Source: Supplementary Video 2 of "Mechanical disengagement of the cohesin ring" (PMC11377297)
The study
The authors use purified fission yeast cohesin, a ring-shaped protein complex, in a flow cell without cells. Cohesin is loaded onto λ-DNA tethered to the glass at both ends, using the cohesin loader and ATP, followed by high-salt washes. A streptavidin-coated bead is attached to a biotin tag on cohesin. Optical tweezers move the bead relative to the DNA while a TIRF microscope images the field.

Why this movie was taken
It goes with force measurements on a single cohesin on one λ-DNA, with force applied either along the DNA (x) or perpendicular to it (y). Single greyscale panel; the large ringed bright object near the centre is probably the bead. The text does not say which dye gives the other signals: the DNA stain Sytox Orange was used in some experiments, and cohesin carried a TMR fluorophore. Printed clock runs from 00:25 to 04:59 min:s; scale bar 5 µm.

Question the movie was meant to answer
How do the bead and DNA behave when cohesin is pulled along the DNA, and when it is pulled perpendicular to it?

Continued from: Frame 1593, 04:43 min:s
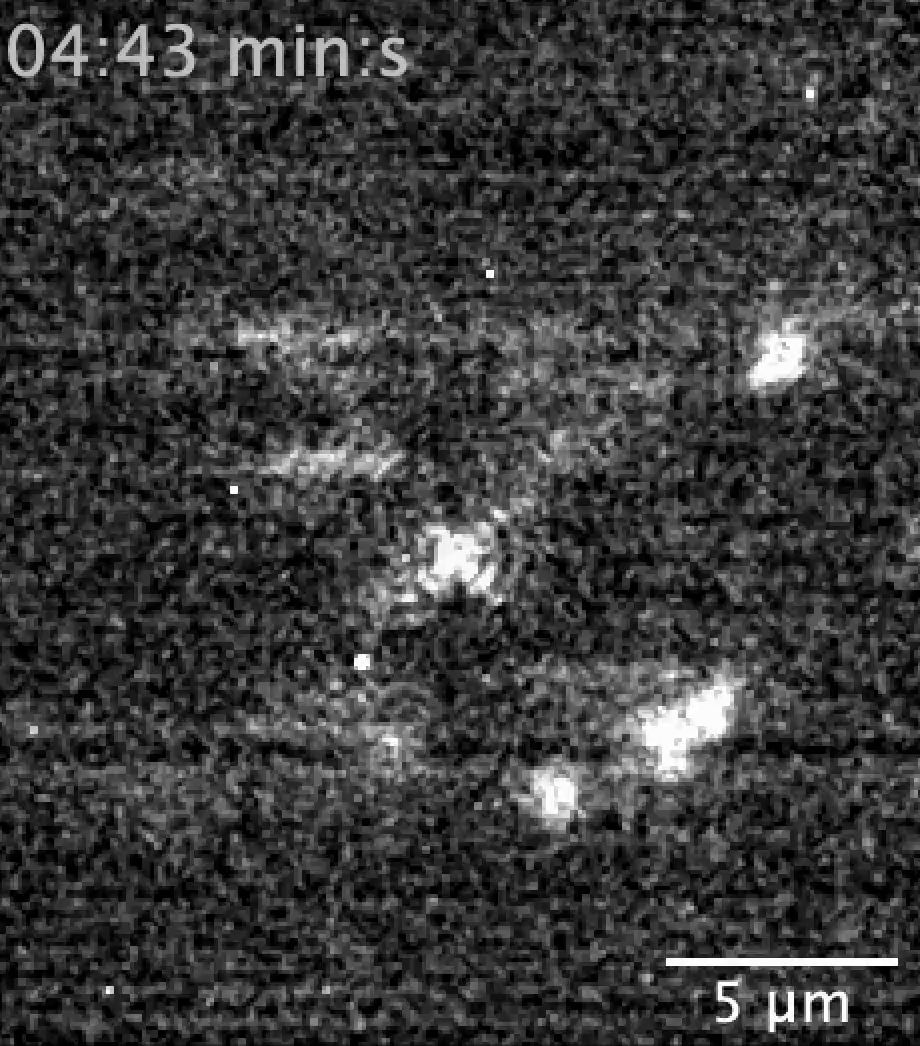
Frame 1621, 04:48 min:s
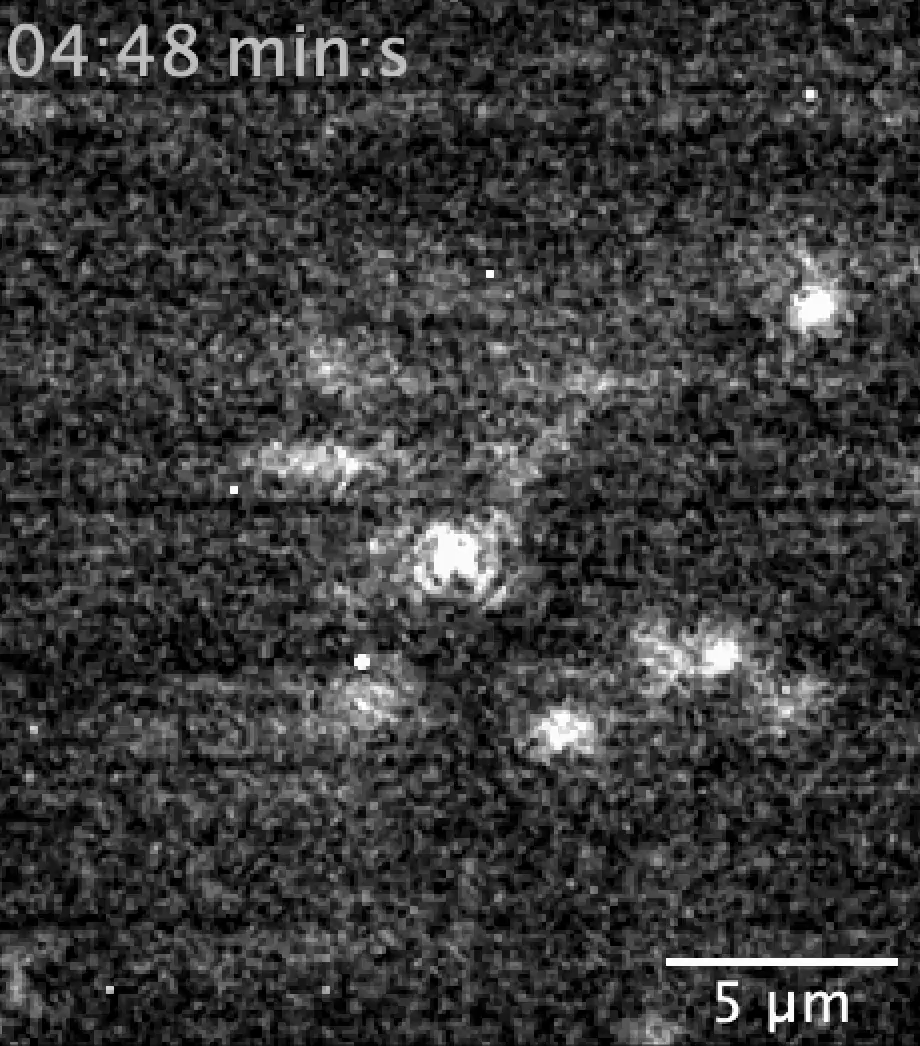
Cohesin is still holding the DNA as the sideways pull continues. The surface advances another 1.2 µm crosswise while the trapped bead stays put. The arm from the bead's upper right flank persists through the interval and steepens to about 50° from the DNA axis; over several seconds it averages to a fairly straight line about 5 µm long. In single frames it changes shape, curving at 04:46, blurring at 04:47 and appearing to turn level at 04:48. Such flexing suits DNA with some slack left, fluctuating about a stretched mean path. The level part at 04:48 is probably a neighbouring strand that the arm crosses nearly 4 µm beyond the bead.

A steadily steepening arm that always points to the bead is what an enclosing ring should produce, and static scatter cannot imitate it. The left arm is too faint to follow here, and the bright left patch again ignores the motion, so this stretch of the evidence is one-sided. I see no snap-back.

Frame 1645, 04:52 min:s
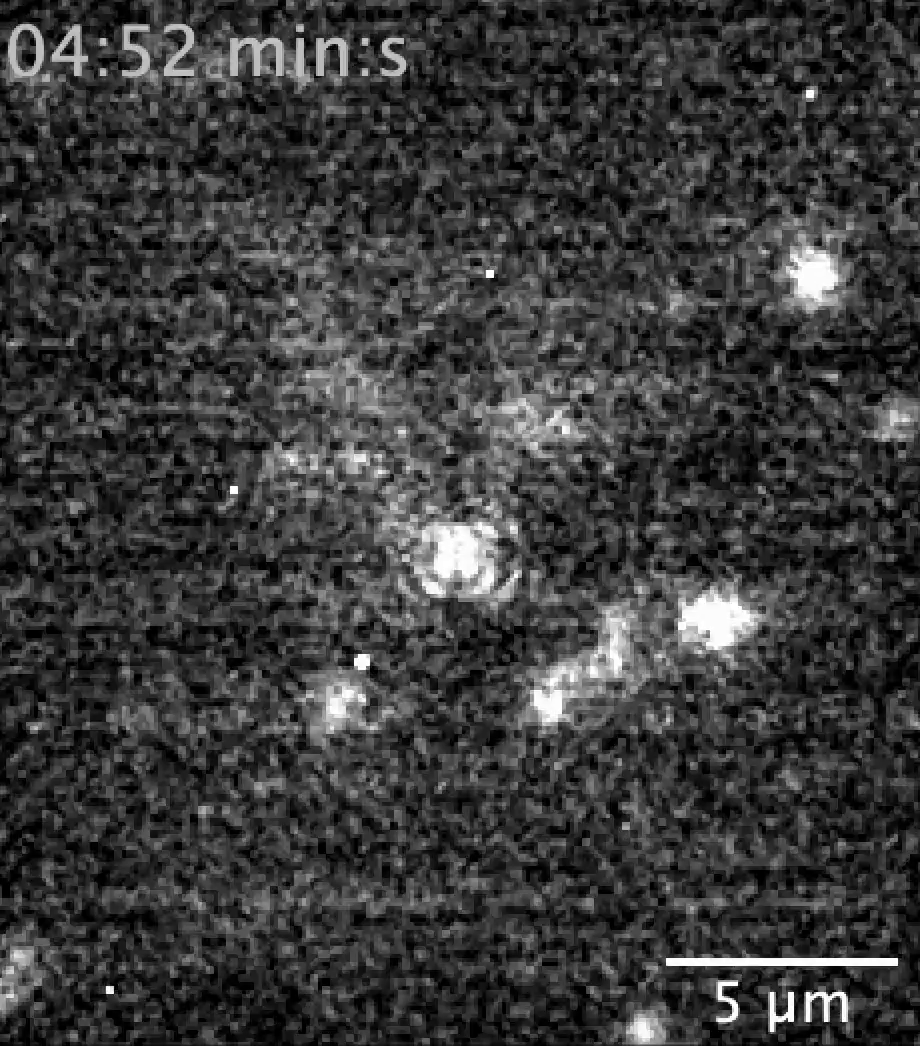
Cohesin still appears to hold the DNA, although the right arm loses its sharp form in single frames. The surface advances about 0.9 µm more crosswise by 04:52 while the trapped bead stays put, so the ring should carry more load. The right arm blurs by 04:49, becomes a broad haze at 04:51 and leaves only a short patch about 3 µm beyond the bead at 04:52, much of it probably fixed scattered light.

Taken over these seconds together, however, an arm still rises from the bead on the right at just over 50° from the DNA axis, and one reappears on the left at about 60°. Both are steeper than before, so the V is narrowing as the offset grows. Dimming is expected as the DNA is drawn out, since each micrometre of the image then holds less stained DNA, and the part near the bead may be rising out of the TIRF layer.

I see no strand snapping back or straightening, and the continued V argues against release.

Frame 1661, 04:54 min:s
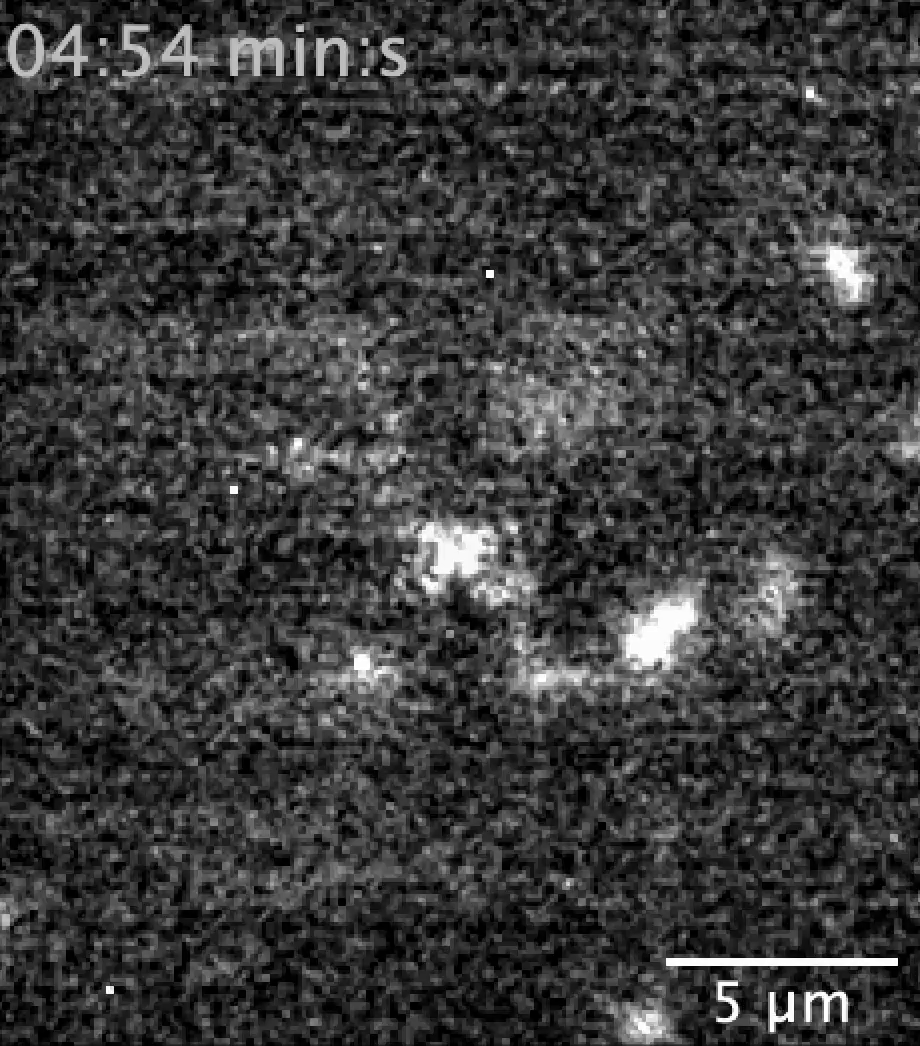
Cohesin probably keeps its hold on the DNA as the pull continues. The surface as a whole moves only about 0.5 µm crosswise; single coils vary between roughly 1 µm forward and slightly backward because they fluctuate on their tethers. A left arm still rises steeply from the bead, at about 65° from the DNA axis, when these seconds are taken together. The right side is a broad haze about 3 µm beyond the bead, where slack or out-of-focus DNA and scattered light cannot be told apart.

The bead's rings persist to 04:53, then break up in a single exposure at 04:54, leaving an irregular bright core. So brief a change could be a momentary tilt or height shift, or a passing DNA coil, and is not evidence that the ring opened. At the same moment a faint, bent streak links the bead's lower right flank to the neighbouring coils. These had lined up as a chain and then separated, so this is probably flexible DNA passing close by, on the wrong side for the bow. I see no strand snapping back.

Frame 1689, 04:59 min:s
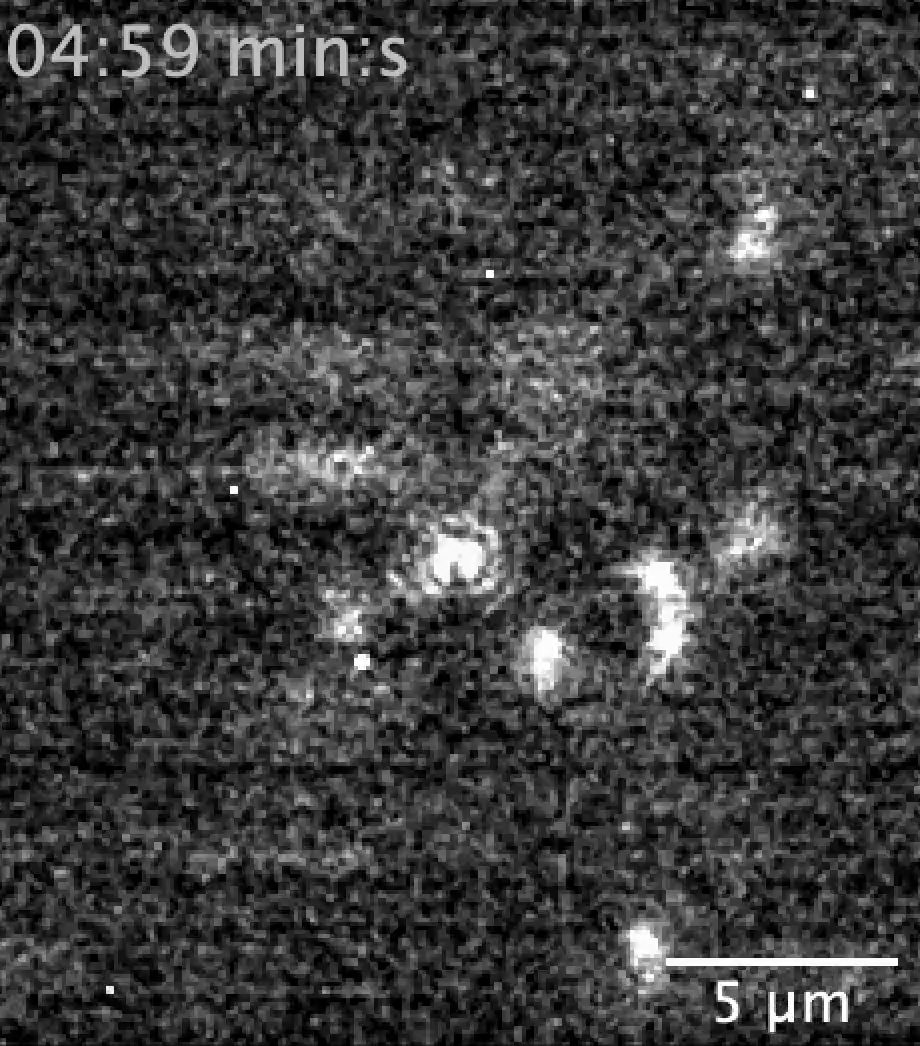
Cohesin is still holding the DNA when the movie ends. The surface advances somewhat under 1 µm further crosswise while the trapped bead stays put, and its rings are back by 04:55. Over the last few seconds both arms of the bow stand out together: an upright V with its point at the bead, its arms about 55 to 65° from the DNA axis and traceable about 6 µm beyond it. The surface is now some 8 µm from the DNA's resting line, much as at the peak of the first pull, so the helix is probably again close to fully drawn out.

The level left streak, about 2.5 µm long by 04:59, does not follow the surface and is scattered light. Nearby coils separate, and one curls into an arc, probably from thermal motion of tethered DNA.

Overall, the bead ran along the DNA in both directions without dragging it, yet bent it into a V when pulled to either side. That fits a sliding ring enclosing DNA and resisting sideways escape. I saw no snap-back.

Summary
Cohesin is a protein ring that, once loaded by its loader and ATP, can enclose DNA and hold it without gripping the sequence. Here a trapped bead serves as its handle, while the surface carrying the tethered λ-DNA moves past. From about 00:32 the surface ran 6.4 µm along the DNA axis until 01:17, then back 3 µm by 01:42. The strand beside the bead stayed level, and the stretch between its left end and the bead shortened from over 9 µm to about 3 µm without DNA bunching up. From about 01:45 the surface moved crosswise. The DNA was drawn into an inverted V pointed at the bead, which steepened smoothly to about 60 to 65° by 02:36, was held for 20 s at an offset of 7.7 µm, and flattened again from 02:56. Lengthwise travel resumed with the DNA still bowed (03:34 to 04:06). The strand straightened through the bead by about 04:15, then bowed the opposite way into an upright V that lasted to the end. A ring that slides lengthwise but catches the helix sideways best explains this. I saw no snap-back.

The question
Along the DNA, the bead moved several micrometres in both directions without visibly dragging, bunching or bowing the strand. Taken alone, an uncoupled bead would look the same, but the later bow shows that bead and DNA were linked. Across the DNA, the strand bent sharply at the bead and stayed caught through a full pull, hold and release in one direction and a second pull of about 8 µm in the other. The V is clear when a few seconds are taken together, although single frames often show only one arm; from about 04:43 to 04:48 the left arm could not be followed. Its arms change slope with the offset, which the fixed scattered light beside the bead cannot do. In the paper's companion movie of a single-cohesin pull to rupture, the V vanishes within about 2 s and level strands remain; nothing like that happens here. Force cannot be read from the images, and the single cohesin is not itself visible, so that it, and not some other bead-DNA contact, makes the link rests on the experiment's design.

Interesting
First, sliding costs almost nothing while sideways escape is strongly resisted. From cohesin's reported diffusion of about 1.7 µm²/s [PMC5167347], drag at 0.15 µm/s should be far below 0.01 pN, whereas during the hold the arms together measured roughly 17 µm, about the full length of λ-DNA, so tension was probably appreciable. Confidence in this contrast is moderate to high. Force traces for the two directions would give the ratio.

Second, cohesin may slide along DNA that is bent at the ring. Between 03:48 and 04:04 the bow's point stayed at the bead while the slopes of its arms were exchanged, as the bead moved nearer one end of the DNA and then the other. Confidence is moderate, because a grip on slack DNA could give similar slopes. Repeating the lengthwise run at the full sideways offset, where no slack is left, could test this.

Third, the ring resisted pulls from both sides and survived at least 20 s near full extension. That suits an enclosing ring, whose weakest interface must hold whichever way it is loaded. Confidence that it did not release is high; which interface bears the load is not shown. Calibrated force steps with crosslinked hinge, head or kleisin contacts could show where it opens.

